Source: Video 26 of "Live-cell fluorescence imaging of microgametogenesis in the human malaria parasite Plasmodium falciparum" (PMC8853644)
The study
The authors develop live widefield imaging of male gametocytes (P. falciparum NF54) forming male gametes, and use it to examine the effects of inhibitors.

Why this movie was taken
It belongs to the drug set. Gametocytes were given 25 µM bortezomib, a proteasome inhibitor, for 3 h at 37°C, then activated in ookinete medium at room temperature. Magenta: SiR-tubulin (microtubules). Green: WGA-488 (host erythrocyte membrane). Blue: Vybrant DyeCycle Violet (DNA). Main panel: 3D view in a white box; inset at lower right: MIP. Z-steps were 0.2 µm; early stages (0-10 min after activation) were filmed this way. This file has 8 frames, about 3 distinct; no clock or scale bar is visible in the frames supplied.

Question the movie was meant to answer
How are microtubules, DNA and the host erythrocyte membrane arranged in a bortezomib-treated male gametocyte, and does anything change during the recording?

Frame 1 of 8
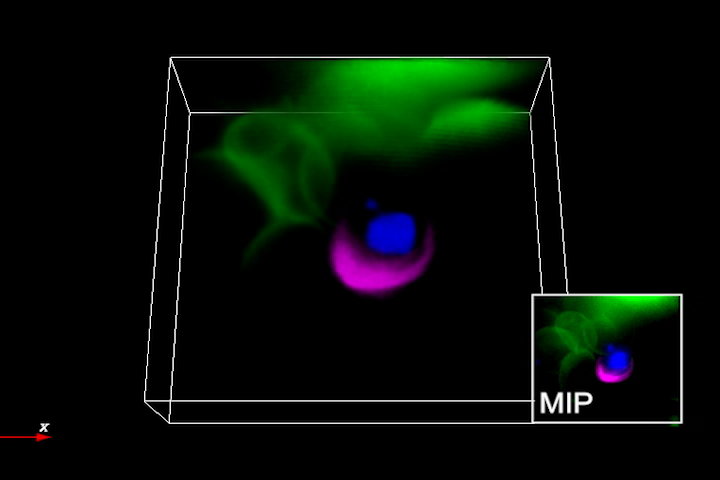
The cell is a male *P. falciparum* gametocyte, a sexual-stage parasite that matures inside a red blood cell. On activation, which normally happens in the mosquito gut and is mimicked here by ookinete medium and cooling, an untreated male rounds up, escapes its host cell, replicates its genome three times (1n to 8n) and builds eight axonemes in its cytoplasm. These then beat their way out, each with a genome, as male gametes. Bortezomib blocks the proteasome, so the movie probes whether this program depends on protein degradation, for instance to clear cell-cycle regulators or remodel the cell.

In this cell, SiR-tubulin marks a strongly curved, one-sided crescent of microtubules, thick on one flank and thin on the other, cupping a compact DNA mass. The curvature suggests the parasite has at least partly rounded. New axonemal microtubules are the likelier source: axonemes normally coil around the nucleus, whereas subpellicular microtubules are already coming apart in mature gametocytes and degrade further within minutes of activation (PMC8789139). No filaments resolve, so a persisting array remains possible. No rod-like spindle crosses the DNA. The DNA forms one main body of unreadable ploidy. The small DNA spot beside it, joined to it by signal in the projection, might be organellar DNA, a nuclear fragment or attached debris.

No WGA-labelled ring encloses the parasite. The labelled membranes lie beside it, probably neighbouring erythrocytes or a shed host membrane, and a fine strand runs from them past the tip of the crescent's thicker arm. Loss of the WGA ring is the usual sign of egress (PMC4194377), but one frame cannot exclude weak labelling.

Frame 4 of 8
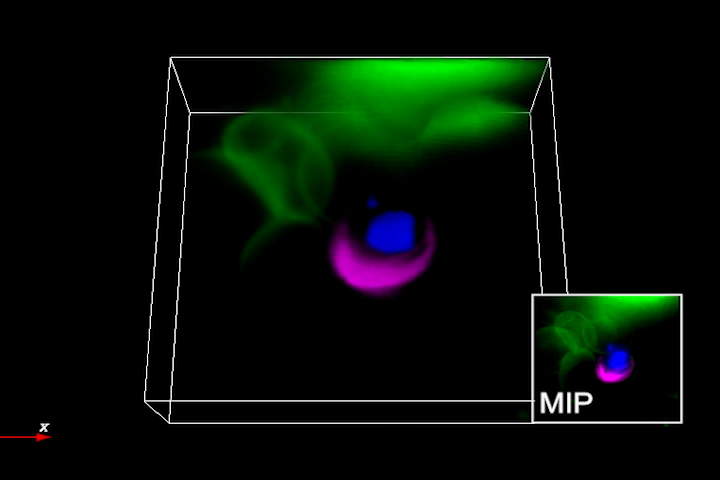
The gametocyte holds its arrangement over this interval. The SiR-tubulin crescent keeps its curvature and one-sided position around a single DNA mass, whose slight change in outline could come from a small rotation or imaging noise. The microtubule array neither visibly extends around the nucleus nor uncoils or beats, and the DNA does not divide. The cell is therefore not exflagellating here, but with no clock I can't tell a bortezomib-induced arrest from an interval too short to show progress.

A faint gap in the crescent's thinner arm hints at more than one microtubule bundle, though it is too close to the resolution limit to identify axonemes. The small DNA spot stays close to the main mass, which makes freely drifting debris less likely but does not establish what it is. The WGA-labelled membranes also stay beside the parasite, so no egress is seen happening; if the host membrane was lost, that came before the recording.

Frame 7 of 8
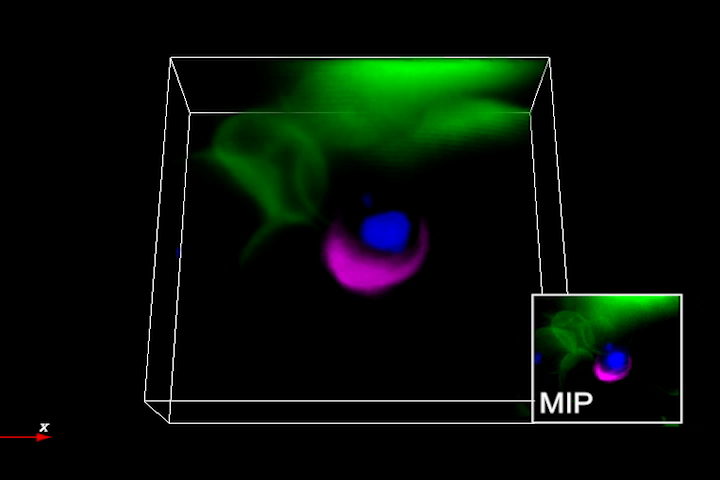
The gametocyte still makes no visible progress toward male gametes. Its SiR-tubulin crescent keeps the same one-sided curve, thick on one flank and thin on the other, and the DNA remains one main body whose outline shifts only slightly. Its DNA signal does not rise, so nothing points to further genome replication, though the display saturates and bleaching could mask an increase. The crescent and DNA move together by about 6% of the crescent's width, so the cell is drifting or being carried rather than rearranging inside or beating. This stasis would fit a block upstream of axoneme motility and nuclear division, perhaps because regulators normally cleared by the proteasome persist, but the movie has no untreated control or clock to test that.

The nearest lobed WGA-labelled membrane shifts with the parasite by about the same distance, while its trailing tip and the more distant membranes hardly move. This is therefore local movement, not a shift of the whole field. A fine WGA-labelled strand still reaches from this membrane to the tip of the crescent's thicker arm, so the two may be tethered, as a partly shed host membrane would be, or simply touching. The small DNA spot moves with the nucleus, though it looks fainter, mostly in the 3D view. Another DNA spot far from the cell, faint at the start and out of view in between, is now bright. Free DNA-bearing material is evidently drifting in the medium, but the spot by the nucleus does not behave that way.

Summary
A male gametocyte must coordinate three processes to make gametes: escape from its red blood cell, genome replication from 1n to 8n, and assembly of eight axonemes that later beat their way out with the DNA. Here the proteasome was inhibited before activation, testing whether protein degradation is needed for that program. In *P. berghei*, inhibiting the proteasome before activation reduces exflagellation (PMC10006092).

In frame 1, the parasite already has a curved, one-sided SiR-tubulin crescent cupping one compact DNA mass, with no WGA-labelled membrane visible around it and no spindle rod across the DNA. In frame 4, the microtubules keep this arrangement and the DNA stays undivided. By frame 7, microtubules and DNA have moved together by about 6% of the crescent's width, and the nearest membrane has moved with them while more distant membranes stay put. The parasite shows no axoneme beating, nuclear division or gamete release. The frames carry no clock, so how long it stayed in this state, and how long after activation, is unknown.

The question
The movie answers this partly. Its three distinct frames (1, 4 and 7) show the arrangement clearly: microtubules form a crescent along one side of the parasite, DNA sits as a single main mass in its hollow, and WGA-labelled membranes lie beside the cell rather than around it. The organization does not change; only a small shared displacement appears in frame 7.

The movie does not show that bortezomib caused this state. Untreated cells in the same study form a straight spindle on the DNA and then a spread of axonemes. Three other bortezomib-treated cells instead gather their microtubules beside the nucleus or toward one pole, as here, and one of them enlarges its microtubule mass during recording. The one-sided array may therefore be a drug phenotype, and treatment does not stop all microtubule assembly. Without a clock, though, this cell alone cannot separate arrest from slow progress or a short recording. Ploidy and axoneme structure are unresolved. Absent WGA enclosure suggests, but does not prove, completed egress; two of those treated cells still sit inside a WGA ring.

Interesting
First, the microtubule crescent is lopsided, thick on one flank and thin on the other, in all three frames. Axonemes may be bundled from basal bodies that failed to separate: in *P. berghei*, loss of the ubiquitin-ligase subunit FBXO1 delays that separation and leaves axonemes attached to each other (PMC10006092). Persisting subpellicular microtubules are less likely, since they normally come apart by maturity and activation (PMC8789139). I am confident of the asymmetry, not its cause. Expansion microscopy with axoneme, basal-body and inner-membrane-complex markers, in treated and control cells, would test it.

Second, a small DNA spot stays near the nucleus and moves with it by frame 7, unlike a far spot that fades from view and returns as loose material would. The near spot could be organellar DNA, a nuclear fragment or attached debris; its association is moderately sure, its identity unknown. Apicoplast and mitochondrial reporters plus a nuclear-envelope marker would distinguish these.

Third, a fine WGA-labelled strand reaches the crescent's thicker arm in all three frames, and the membrane it comes from moves with the parasite. It might tether the parasite to shed host membrane, suggesting incomplete detachment, but simple contact is as plausible. Confidence is low. Filming from before activation with erythrocyte and vacuole-membrane markers, then applying gentle flow, would test attachment.

